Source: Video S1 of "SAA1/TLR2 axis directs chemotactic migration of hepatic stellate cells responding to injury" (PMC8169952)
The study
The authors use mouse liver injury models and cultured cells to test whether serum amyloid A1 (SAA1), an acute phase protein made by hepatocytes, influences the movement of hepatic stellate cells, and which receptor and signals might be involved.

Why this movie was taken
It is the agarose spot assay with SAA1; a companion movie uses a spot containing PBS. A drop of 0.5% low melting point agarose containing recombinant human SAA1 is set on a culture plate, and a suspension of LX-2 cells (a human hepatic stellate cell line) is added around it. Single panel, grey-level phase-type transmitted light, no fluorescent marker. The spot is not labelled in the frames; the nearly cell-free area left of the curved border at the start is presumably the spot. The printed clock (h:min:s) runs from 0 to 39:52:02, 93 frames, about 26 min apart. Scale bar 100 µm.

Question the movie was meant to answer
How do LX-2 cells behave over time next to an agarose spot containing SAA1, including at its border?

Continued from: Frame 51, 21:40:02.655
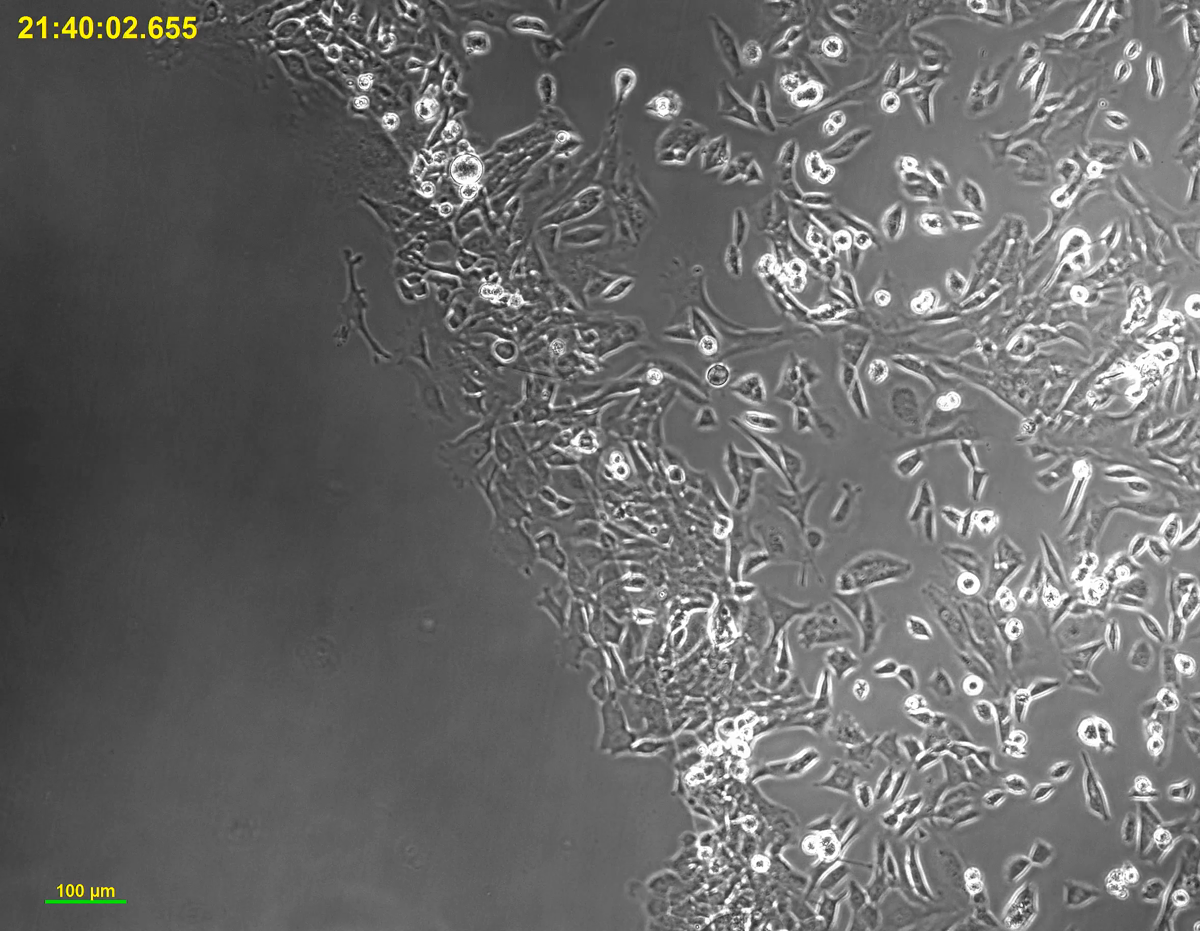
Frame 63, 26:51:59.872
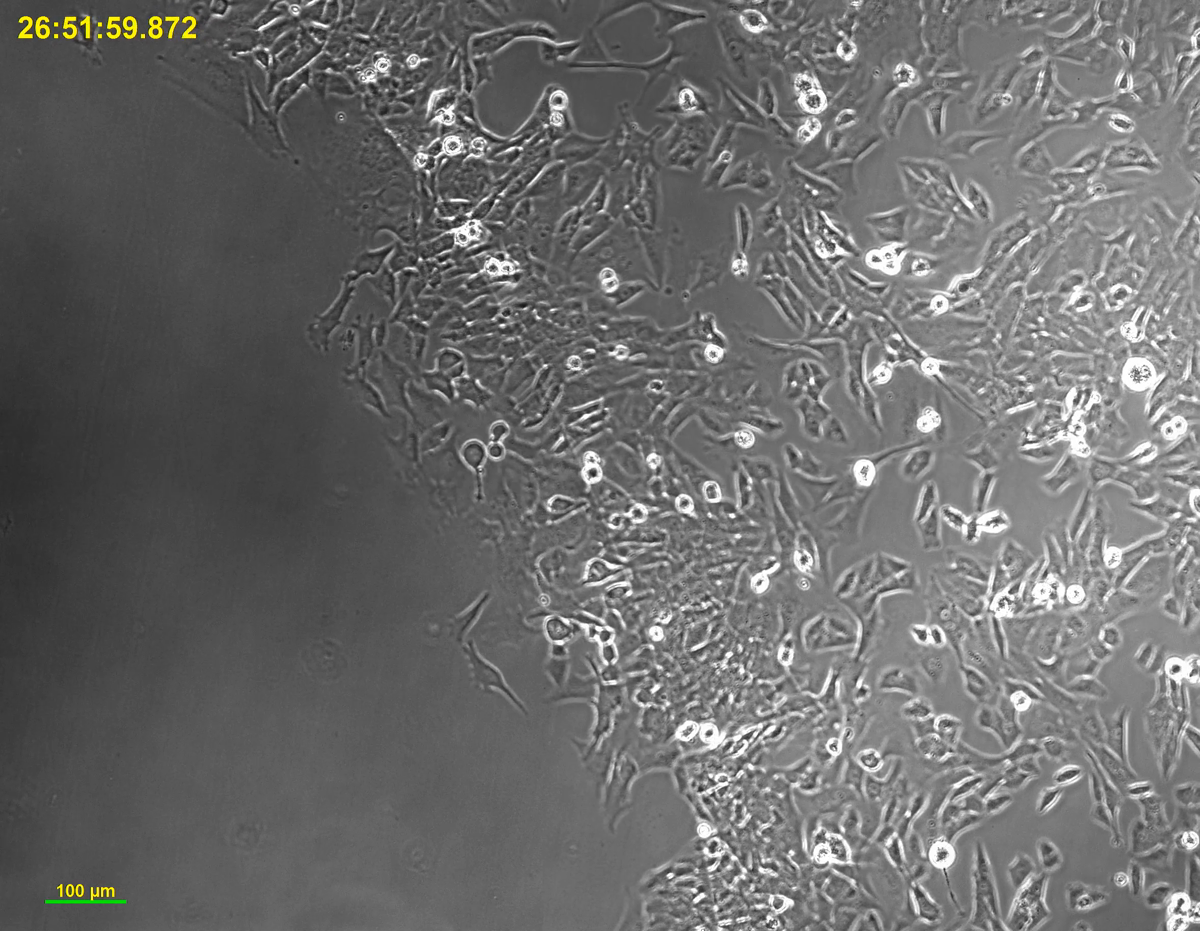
The LX-2 cells enter the presumed spot faster: the middle margin, which had been creeping at about 5–7 µm per hour, now moves at nearer 10. Along the lower-middle border, two cells stretch beyond the band from about 24:16 and have pulled free by 25:08. By 26:52 they lie end to end, roughly 100 µm past the earlier margin. They must pull themselves there by their own protrusion, adhesion and myosin-driven retraction, yet they too lie nearly parallel to the border.

The upper-middle spindle is no longer alone: neighbours align beside it from about 23:24, and together they become a branched group reaching perhaps 30–40 µm deeper. Follower cells are thus closing the gap. The upper border also extends. The lowest part is slowest: spindles begin to skirt an empty stretch of border that cells never entered, leaving a smooth cell-free bay, so local gel adhesion probably matters. Low-contrast discs and doublets near the margin suggest continuing division under the gel.

On the plate, cells fill gaps without collective drift. One round pair stays unflattened from 23:24 onward, so not every doublet signals a fresh division. Net entry is real; growth and attraction could both feed it.

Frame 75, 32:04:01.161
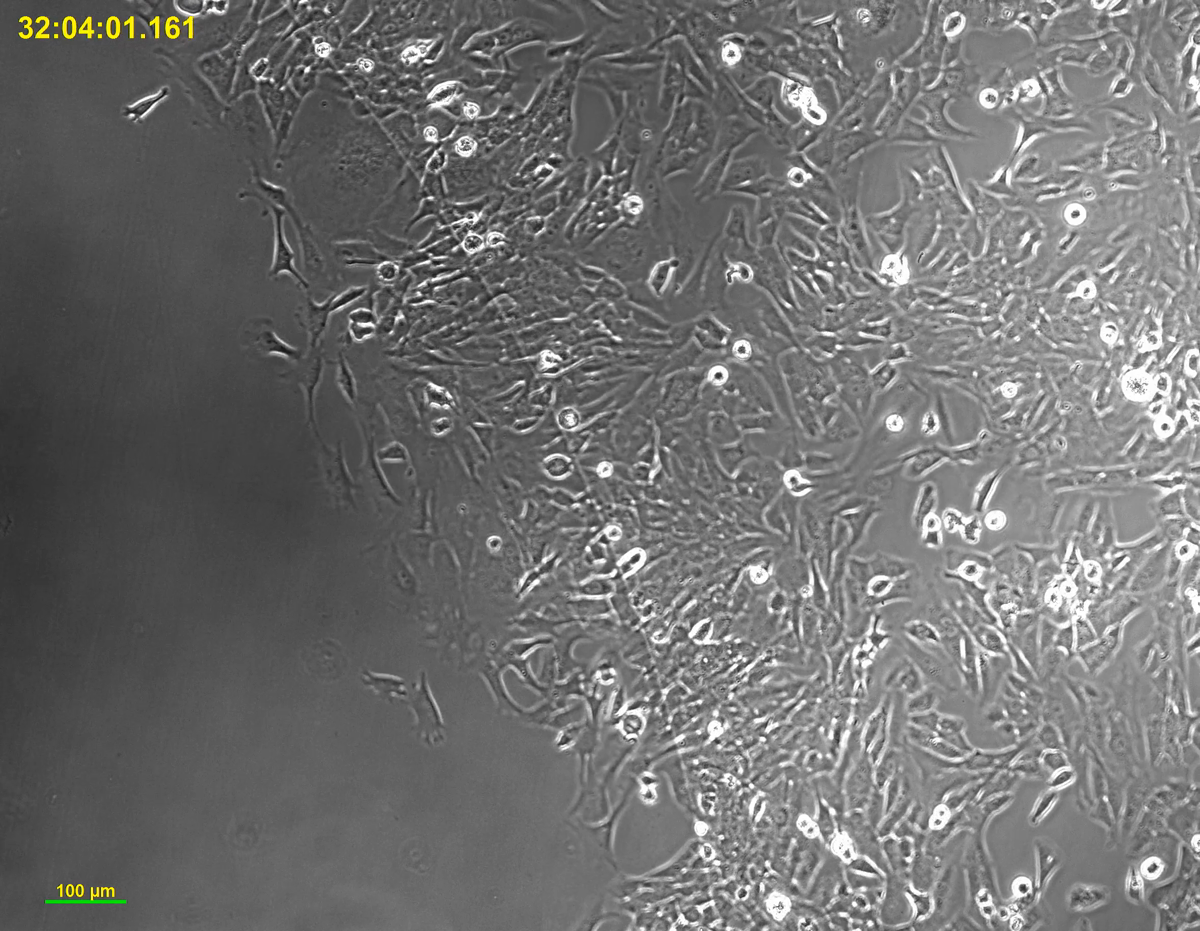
The LX-2 cells are entering the presumed spot as a broadening, loosely connected front as well as singly. The upper-middle leader gains about 65–80 µm by 29:28, then holds while neighbours extend beside it. Thin cells also carry the middle margin roughly 60–100 µm deeper, while the lowest border gains only about 40 µm, along spindles that skirt its cell-free bay.

The two free lower-middle cells end about 100 µm deeper, their clearest inward travel yet. Repeated actin protrusion and myosin-driven release probably power it, and SAA1 attraction could bias it. Yet a lone cell that enters the view far beyond the upper border first drifts along the spot, then moves about 90 µm back toward the band by 32:04. That fits random motility or a faded gradient better than steady steering.

At the original border, spindles increasingly lie across the line rather than along it, so many cells stream through even though the leaders often lie side-on. In the two companion spot movies, the cells nearest the border line up along it instead. On the plate, gaps narrow, while scattered cells keep rounding, some probably to divide. Crowding therefore persists behind the front and may help push, but crowded companion rims do not enter.

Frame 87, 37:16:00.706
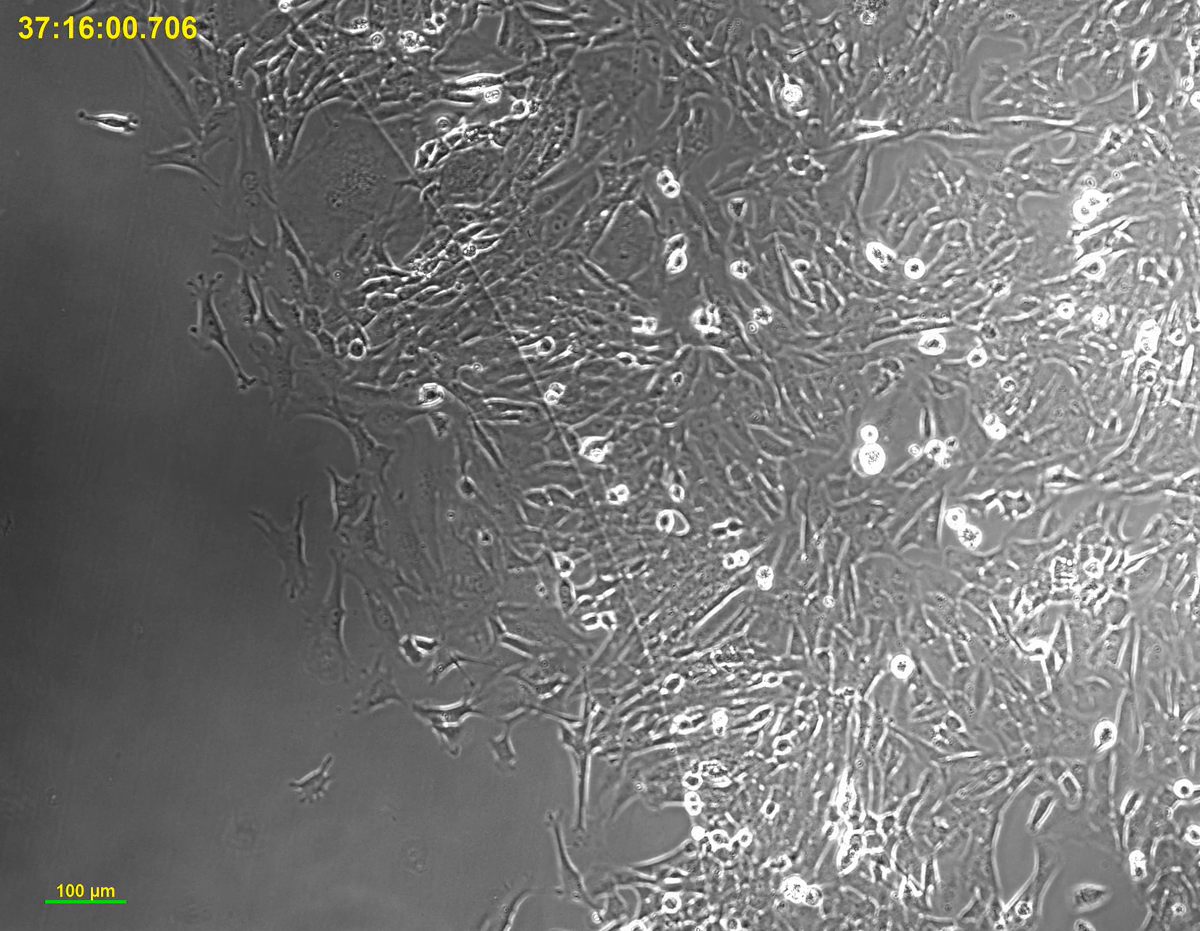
The LX-2 cells now invade along nearly the whole border, and even the lowest part deepens by about 40-50 µm. The middle front deepens by roughly 60-100 µm and absorbs one of the two lower-middle cells. The other travels about 150 µm over five hours, the longest run so far, but the path is oblique: about 110-120 µm leads away from the border and about 100 µm along it. Its own protrusion-adhesion-retraction cycle must power that, and SAA1 could bias it.

Its fellow invaders disagree, however. The upper-middle leader advances by 34:40, then holds, parallel to the border. The lone upper cell wanders, ending about 50 µm farther out.

Division clearly feeds the front: an upper margin cell is a pair at 33:48, another rounds by 34:40, is a pair by 35:32 and has flattened by 35:58, and two more follow farther down between 35:32 and 37:16.

On the plate, gaps fill with aligned spindles. One cell stays round for over four hours, too long for ordinary mitosis, so it is probably failing or loosely attached. Rising density may help this late entry, but equally crowded cells in the companion movies still stop at the edge, so density alone does not explain it.

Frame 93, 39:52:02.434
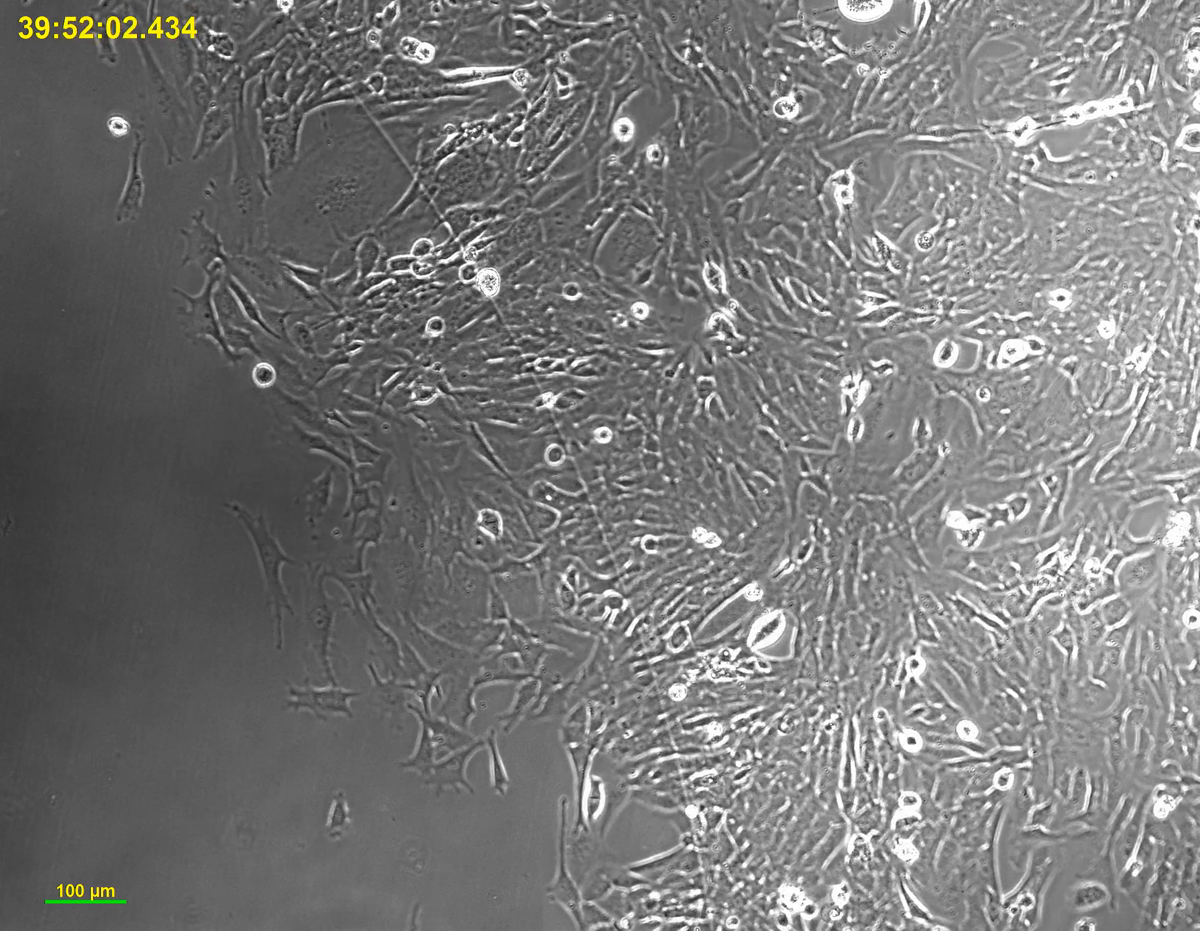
The LX-2 cells keep advancing at the margin while dividing inside it, but their most persistent invader loses its heading. That lower cell goes slightly deeper by 37:42, then drifts about 60 µm back toward the band and along the border. Its earlier run therefore looks more like a persistent random walk, or response to a fading gradient, than sustained SAA1 steering.

Two middle-margin cells round up by 38:08; one is a doublet by 38:34, both sites hold angular cells by 39:00, and round bodies are gone by 39:26. The upper-middle leader group shows a similar rounding and doublet. The lone upper cell also rounds by 39:26, perhaps for mitosis, as a neighbour pulls free beside it. Mid-margin cells gain up to about 30-60 µm, while the lowest border barely moves.

The original gel edge still shows as a fine line running through the sheet, with many spindles lying across it, so the cells passed a border that stayed in place. On the plate, spindles form a crowded layer. In the paper's two companion spot movies, cells also divide and crowd but stay outside the edge for the whole 40 h. Growth and ordinary motility alone therefore seem insufficient, and SAA1-dependent entry is the likelier reading, though single fields cannot exclude a difference in gel seal.

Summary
LX-2 cells invade by attaching, pushing out actin-driven lamellae and retracting the rear with myosin, while division raises their density. None of these molecules is labelled here. At time zero the cells are round and heaped against the gel edge. Over the first 4 h they begin to spread, and thin protrusions pass the rim from about 0:52–1:18, probably wedging between gel and plastic. By 10:50 the heap has become a flat band widening both ways. The first cells leave it for good between 13:00 and 14:44, and one of them divides inside the spot between 17:46 and 19:30. The middle front creeps at roughly 5–7 µm per hour until about 22 h, then speeds up to about 10 and later about 15, with more separated cells. The lowest border starts last, at about 24–27 h, as spindles skirt a cell-free bay. By 39:52 the middle and upper fronts lie roughly 250–350 µm beyond the original edge, the lowest part about 150 µm, and a few lone cells lie farther in. Behind them, spindles form a crowded layer with few gaps. Cells therefore enter through both group expansion and individual motility, but lone cells pause, turn or wander.

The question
LX-2 cells do not stop at the border or retreat from it: they cross into the presumed SAA1 spot and occupy much of its margin, as seen at 10:50, 21:14, 26:51 and 39:52. The gel edge stays visible as a fixed line under the sheet. The paper's two companion spot movies, one of them presumably the PBS spot, behave differently: their rims start equally packed and their cells also spread, divide and crowd, yet none lies beyond the edge in the measured area at 40 h, and those nearest it line up along it. Crowding and ordinary motility alone therefore do not explain entry, and SAA1-dependent migration is the likelier reading. It is not proof: treatments are matched by file order, each condition is one field, this field has more plate cells away from the rim, and gel seal may differ. Nor is steering shown. The lower-middle cell's run up to 37:16 is oblique and later reverses, and plate cells show no collective drift. SAA1 might raise motility or adhesion under the gel rather than point the way.

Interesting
1. LX-2 cells divide under the gel. A separated cell becomes a disc, a doublet and two flat cells (17:46–19:30), and discs and doublets recur at the margin (21:14). Mitotic rounding may be flattened by confinement, and division may help feed the invading front. Confidence in division is high, in its contribution moderate. A histone reporter with z-stacks, plus a proliferation block, would test both ideas.

2. Lone invaders often lie parallel to the border (21:14, 26:51), whereas spindles at the original edge increasingly lie across it, unlike in both companions. Streaming, crowding or gel stress may set this, and attraction at the tip may be weak. The alignment is fairly sure, the cause a guess. Tracking cell angles against replicate SAA1 and PBS spots, and imaging labelled SAA1, would separate these.

3. A very broad, thin cell with a granular centre lies just inside the original edge near the upper border at 39:52. It traces back to the faint lamella that emerged there at about 10 h, so it was an early entrant that stayed near the edge while narrow spindles passed it. It could be polyploid, senescent or more myofibroblast-like. The shape is clear, the identity uncertain. DNA content, senescence-associated β-galactosidase and α-smooth muscle actin staining would tell.

